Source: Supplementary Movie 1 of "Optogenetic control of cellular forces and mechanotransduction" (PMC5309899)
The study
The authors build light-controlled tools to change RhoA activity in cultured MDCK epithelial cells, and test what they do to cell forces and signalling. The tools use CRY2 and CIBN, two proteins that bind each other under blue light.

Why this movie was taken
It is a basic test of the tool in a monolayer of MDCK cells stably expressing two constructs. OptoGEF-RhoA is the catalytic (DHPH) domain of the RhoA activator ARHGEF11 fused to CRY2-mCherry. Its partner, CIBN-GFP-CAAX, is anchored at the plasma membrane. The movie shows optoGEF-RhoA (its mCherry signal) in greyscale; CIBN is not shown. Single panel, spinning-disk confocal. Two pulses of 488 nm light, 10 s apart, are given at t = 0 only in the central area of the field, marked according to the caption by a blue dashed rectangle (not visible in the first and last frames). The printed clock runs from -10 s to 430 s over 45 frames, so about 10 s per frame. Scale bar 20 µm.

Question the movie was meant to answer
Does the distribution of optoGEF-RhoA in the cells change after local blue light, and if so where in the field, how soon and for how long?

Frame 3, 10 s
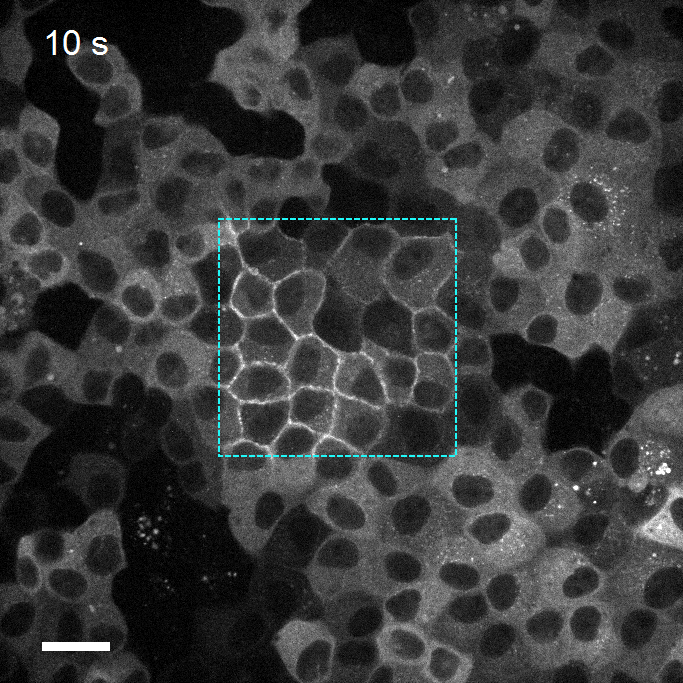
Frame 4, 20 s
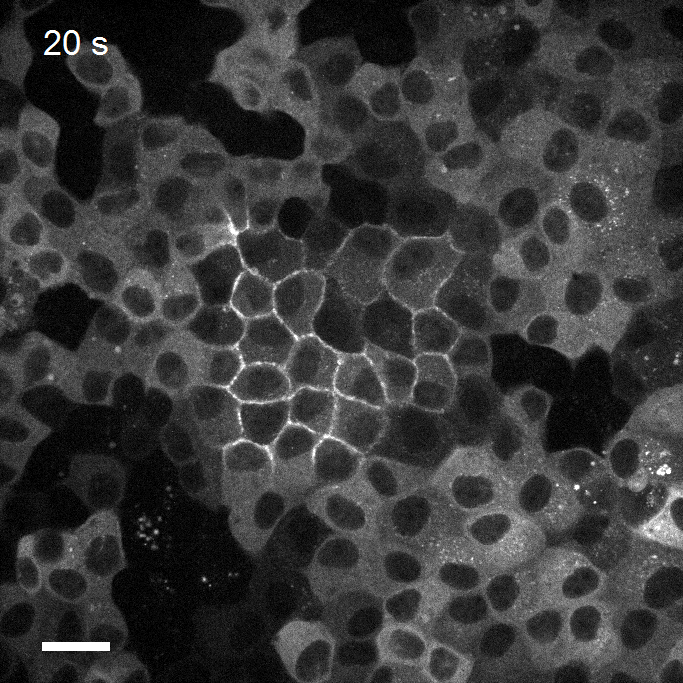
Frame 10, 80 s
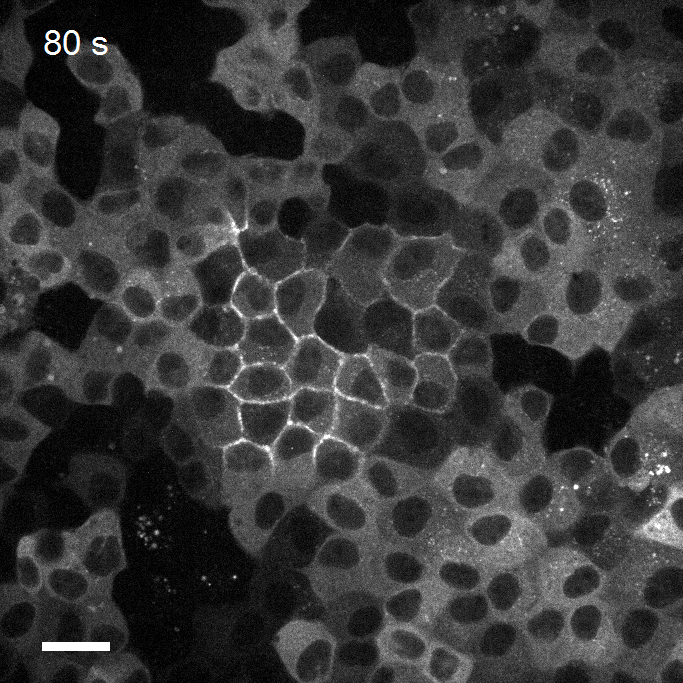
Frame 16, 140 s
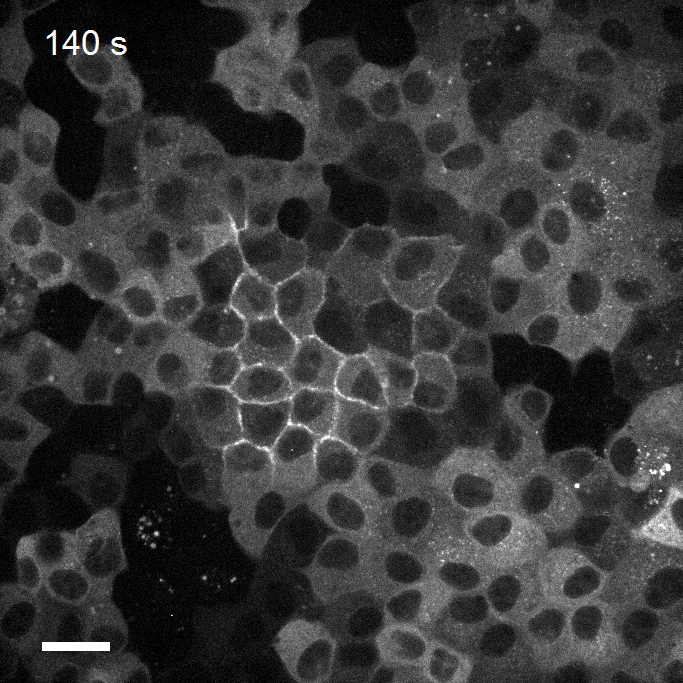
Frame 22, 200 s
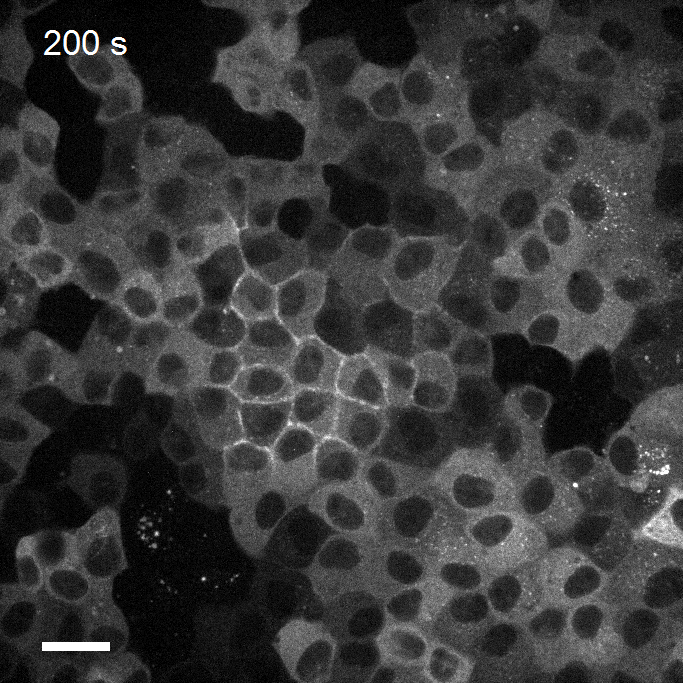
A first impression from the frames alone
The membrane-bound GEF zone does not broaden over minutes, although its anchor is a mobile lipid tail. Frames: the lit-to-unlit contacts fade out within a few micrometres of the light edge by 20 s, and this taper stays in place while it dims up to about 200 s. Established knowledge: lipid-anchored proteins usually diffuse at a sizeable fraction of a square micrometre per second, enough to spread roughly ten micrometres or more in two minutes. Inference: the bound complex may be slowed, for example by CRY2 oligomers bridging several CIBN anchors, by the PH domain holding active RhoA, or by junctional or cortical barriers. Ongoing release into the cytosol, and flux into poorly visible apical or basal membrane, could also hide the spread. The earlier notes record the lack of widening but do not treat it as a mismatch with expected diffusion.

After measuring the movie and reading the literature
Light-placed GEF patch barely spreads along cell contacts
After light recruits a RhoA activator to part of an epithelial cell's membrane, the bright stretch fades roughly in place over several minutes in one filmed field, with slight spreading on two of six contacts, but the movie cannot show that the protein is unusually slow.

Two flashes of blue light on a square of MDCK monolayer pull optoGEF-RhoA onto cell contacts. Cells cut by the edge of the square offer a natural test: one part of a contact is loaded and the next is not. Free movement on a lipid tail should blur the loaded zone while it dims.

What is against the claim comes first. The taper is not strictly fixed. On the clearest contact (A) the signal 4-6 um outside rises from 0.20 to 0.42 of the lit signal between frames 4-9 and 22-28, because it fades more slowly than the lit part, not because it grows. Contact B also broadens slightly; D narrows. No control (anchor FRAP, CRY2 without GEF, non-clustering CRY2) exists, there is one field, and no other movie can test it.

Still, widening is small. Over six contacts the outside/lit ratio changed by +0.06, +0.07, -0.01, -0.04, -0.14 and +0.03, a mean of -0.007 with s.e. 0.032. If the anchor is evenly visible along the contact, spreading the early profiles at 0.1 um2/s for 120 s overshoots in 6 of 6. Drift is below a pixel, the unlit field is steady, and lines beside contact A are mostly flat. Fig. 1b shows CIBN-GFP continuing past the taper on contacts A and B.

That assumption is the weak point. If visibility or anchor density falls off outside, the expected fold at 0.1 um2/s may be as small as 1.2, and A (1.20) and B (1.71) fit. The weaker contacts also depend on the baseline used. So I cannot state a mobility.

The first reader's expectation of ten micrometres or more is too large for this tool: the same group describes a 5 um tail due to diffusion of CIBN-CRY2 dimers. Few-micrometre confinement is ordinary. The printed clock may run slow against Fig. 1c, unconfirmed; that would enlarge the expected spread.

The paper says only that recruitment stayed in exposed cells and shows the taper without comment. Supplementary Fig. 1 lights part of a single cell and plots RhoA biosensor inside versus outside, not GEF spread.

Verdict: a nearly stationary, fading zone is seen, with slight broadening in 2 of 6 contacts. Short-range spread plus release is enough to describe it; unusual slowing by clusters, GEF binding or junctions is untested. Modest interest, a new instance of known confinement.

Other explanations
1. Ordinary diffusion plus release, no anomaly. For: the same group reports a 5 um tail from CIBN-CRY2 diffusion; A and B broaden; with uneven visibility and a broad start D = 0.1 predicts a fold of only 1.2-1.7. Against: C, D, E, F show folds of 0.95, 0.62, 0.87, 1.13. About 35%; it shares the short-range-spread description above.
2. Anchor density or contact height falls outside the edge, hiding spread. For: CIBN-GFP is dimmer in the lower-left area; apical and basal flux unseen. Against: GFP of contacts A and B is visible past the taper in Fig. 1b. About 25%, overlaps with 1.
3. Background, refilling cytosol and video compression. For: cytosol rises as membrane falls; outside signals are only 5-30 grey levels; baseline choice flips C and E. Against: null lines mostly flat; A gives the same answer with three baselines. About 15% that it dominates.
4. Light scatter or the diaphragm edge sets the first taper: likely, but does not settle later widening.
5. Clock error: by eye Fig. 1c '5 min' and '10 min' resemble frames near 17 and 32, so real time may be up to twice the printed clock; spot matching did not settle it. It would raise the forecast spread.

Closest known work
Nearest opened: PMC6240110, de Beco 2018: CIBN-GFP-CAAX with CRY2-DHPH of ITSN or TIAM; recruitment follows light with an exponential tail of 5 um due to CIBN-CRY2 diffusion. It cites Valon 2015 Biophys J, which was not found by search and not opened. Same: few-um confinement of this tool. Differs: basal membrane of single cells, other GEFs, sustained light. Left as new: a time-resolved measure after a brief flash on epithelial lateral contacts, from one field, with no resolved mobility.
PMC12113259 (opened by keyword): PRG DHPH with iLID-CAAX; no diffusion passage returned. PMC5601944 (opening seen in search only): CRY2 can oligomerise and bind CIB1 together, which makes the cluster idea possible only. PMC7735757 (search only): Magnets, spatial confinement.

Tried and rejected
Erfc edge fits: width and position trade off, B hits a bound. Forward-diffusion least squares gave D = 0 (A, B, C), but fixed bright patches bias it to zero, so not used for an estimate. Visibility-corrected forecast: added at revision, weakened the slow-mobility claim. Frame-1 baseline too noisy. Figure spot matching inconclusive. Right-edge contacts bend or move and were not measured. Movies 2 and 3 unsuitable.

